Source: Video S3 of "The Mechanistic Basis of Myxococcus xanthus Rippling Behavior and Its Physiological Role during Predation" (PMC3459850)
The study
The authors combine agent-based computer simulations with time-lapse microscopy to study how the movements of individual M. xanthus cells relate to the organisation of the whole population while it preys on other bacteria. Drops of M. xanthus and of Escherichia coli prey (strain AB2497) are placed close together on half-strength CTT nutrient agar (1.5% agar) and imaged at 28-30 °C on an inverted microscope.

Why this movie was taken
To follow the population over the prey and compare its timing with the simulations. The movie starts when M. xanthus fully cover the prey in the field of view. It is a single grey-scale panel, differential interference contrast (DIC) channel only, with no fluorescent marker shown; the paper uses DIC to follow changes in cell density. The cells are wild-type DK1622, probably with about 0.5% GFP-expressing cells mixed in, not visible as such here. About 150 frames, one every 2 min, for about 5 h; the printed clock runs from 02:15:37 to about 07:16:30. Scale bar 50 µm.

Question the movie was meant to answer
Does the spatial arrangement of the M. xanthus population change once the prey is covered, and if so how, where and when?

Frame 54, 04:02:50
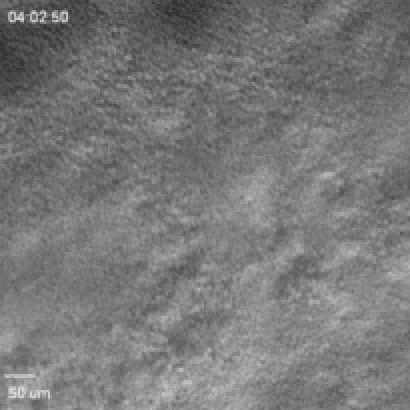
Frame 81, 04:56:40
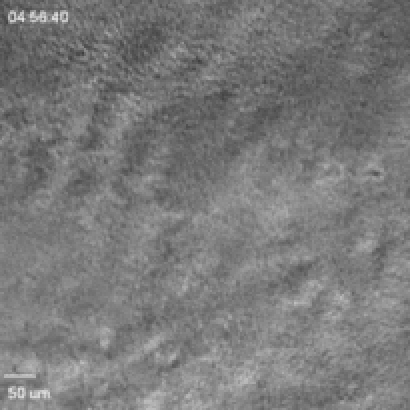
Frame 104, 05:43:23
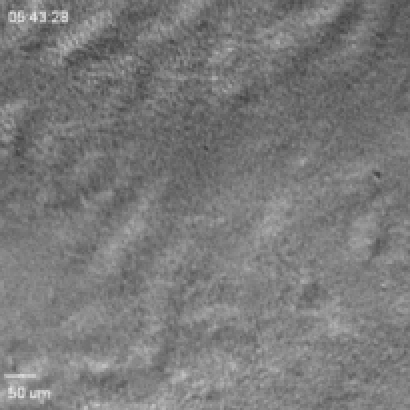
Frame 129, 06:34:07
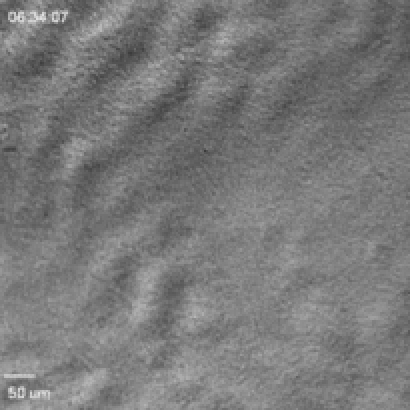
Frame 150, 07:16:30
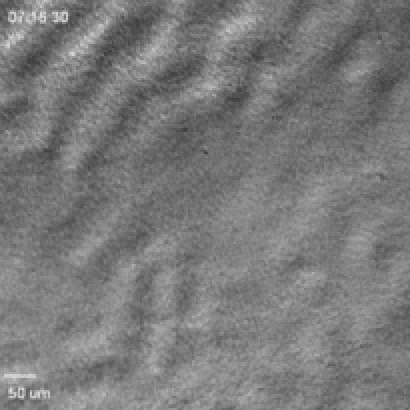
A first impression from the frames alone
Waves appear to diverge from a line inside the train, so part of the population may act as a pacemaker. In the kymograph, crests in the outer half of the train tilt one way (toward the departed band) from about frame 80-105. From about frame 105, crests in the inner half tilt the opposite way (toward the smooth zone). The two sets meet in a chevron inside the train, so waves seem to leave a line within it. Contact-triggered reversal models explain crests passing through or reflecting off each other, but in a uniform population they do not by themselves pick out a fixed source. A strip with higher cell density, better alignment or a slightly shorter reversal period could lead its neighbours. The tilts are visible; the pacemaker reading is inference. One kymograph line crossing slightly oblique crests could also give a chevron if crest orientation differs between the two halves.

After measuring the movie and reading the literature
Bacterial waves spread from inside a ripple patch
In one movie of predatory bacteria moving in synchronous waves, crests heading outward win on one side of a patch and crests heading inward win on the other, so waves seem to spread from a line inside; the line wanders, and a simple simulation of identical cells in a patch with edges gives the same picture without a pacemaker.

Once Myxococcus xanthus has covered its prey, its cells reverse together and their density forms crossing waves. The first reader saw crests leaning one way in the outer half of the wave train and the other way in the inner half, and suggested that a strip between them sets the pace.

What cannot be tested comes first. This movie has no labelled cells to track, part of the train's outer edge lies out of view, and no other movie shows a whole patch with both edges. The cause therefore remains inference.

The divergence itself is seen. The image does not drift, and the chevron stays when the kymograph is drawn close to the crest normal, at three of three positions. Separating the two directions of travel at the 8.7 min period gives outward waves that fade toward the smooth zone and inward waves that do the opposite; a synthetic standing wave gives no such split. On five lines and eleven time windows, a diverging crossing was found in 37 of 55 and a converging one once. The right end of the train mostly shows inward waves only.

The line is not a fixed place: it drifts by up to about 110 µm in two hours. The evidence on its clock is mixed. In frames 91-120 the local period is shortest inside the train near the line on three of four lines, by about 2-5%, without a significance test. In frames 116-150 none of four lines has its minimum there. A lasting pacemaker is not supported; a transient fast core remains possible.

A patch with edges may be enough. Waves entering from ground without ripples start weak, strengthen as they cross, and leave. In this movie net direction follows the fall-off of ripple strength in three of three windows (r 0.43-0.61, above shifted-map nulls). A model I wrote, with identical cells and signalling limited to a strip, diverged in three of three seeds; signalling everywhere gave balanced waves. Its parameters were not fitted, and a 10% faster strip did not change its flux clearly, so it shows that a pacemaker is unnecessary, not absent.

The amplitude link does not appear in S2, the other long movie of real cells, where all five windows lie between -0.10 and 0.21, nor in the simulations S1 and S4; S6 gives 0.23. So the rule is shown for one movie only.

The source paper uses the movie for timing; the passages and figures I opened (Figures 1-3, S7, S8, part of Text S1) do not discuss net wave direction. Imaging a whole patch with tracked cells would decide what remains.

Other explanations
A. Pacemaker strip with a faster clock (about 20%). For: in frames 91-120 the local period is shortest inside the train, near the line's path, on 3 of 4 lines: (65,218) 8.87 min outside, 8.60 at s=0, 9.06 inside; (60,250) 8.89, 8.60 at s=30, about 8.9; (65,180) 8.76, 8.50 at s=45, 8.87; depth about 2-5%, not tested for significance, and weak-signal ends may inflate it. Against: in frames 116-150, 0 of 4 lines have the minimum at the line; (65,218) goes from 8.38-8.45 outside to 8.66 inside; (70,140) is shortest at the outer end. The line wanders. A faster core is also what stronger contact signalling there could give (inference). My model strip with a 10% faster clock (1 run) did not change flux clearly, so flux alone cannot decide; model periods across the strip were not measured. B. History: patches send waves out as they grow, later filling to a lattice (about 12%). For: chevron fades to diamonds; transient chevrons by eye in S1. Against: during S1 growth the flux-amplitude correlation is only 0.07-0.13. C. Oblique crests across one line (under 2%): chevron persists near the crest normal and in the 2D split. D. Alias or fixed DIC shading (about 1%): 4.3 frames per period, one clean peak.

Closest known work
Nearest opened: PMC3459850, the same movie; same: contact-induced reversals, crossing and reflecting waves, ripples only on prey. Left as new: a map of net wave direction within the train, and its wandering divergence line, in one movie. PMC8570273 (passages): ripples on prey differ between mutants in speed and wavelength; no direction map in passages read. PMC8468851 (passages): wavelength by 2D Fourier; no direction map in passages read. PMC7314552 (abstract only): mitotic waves from faster pacemaker regions, a true pacemaker. PMC12804330 (abstract only): general wavelength selection. PMC384728 not available. Sources and sinks of counter-propagating waves are standard pattern theory from memory; one search did not return such a paper.

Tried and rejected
Oblique-crest artefact, drift, filter leakage and alias: rejected. Persistent period minimum on the line: 3 of 4 lines early, 0 of 4 late. Amplitude link in S1, S2, S4: not found; no null was run there, and S2 has codec steps every 20 frames. Pacemaker strip in the model: not separable by flux. Claims withdrawn from the first draft: that each lower patch diverges, that the split covers the whole upper train, and that any period difference must be under 1%. Not possible: reversal tracking in S3 (no fluorescence); density on the line (DIC only).

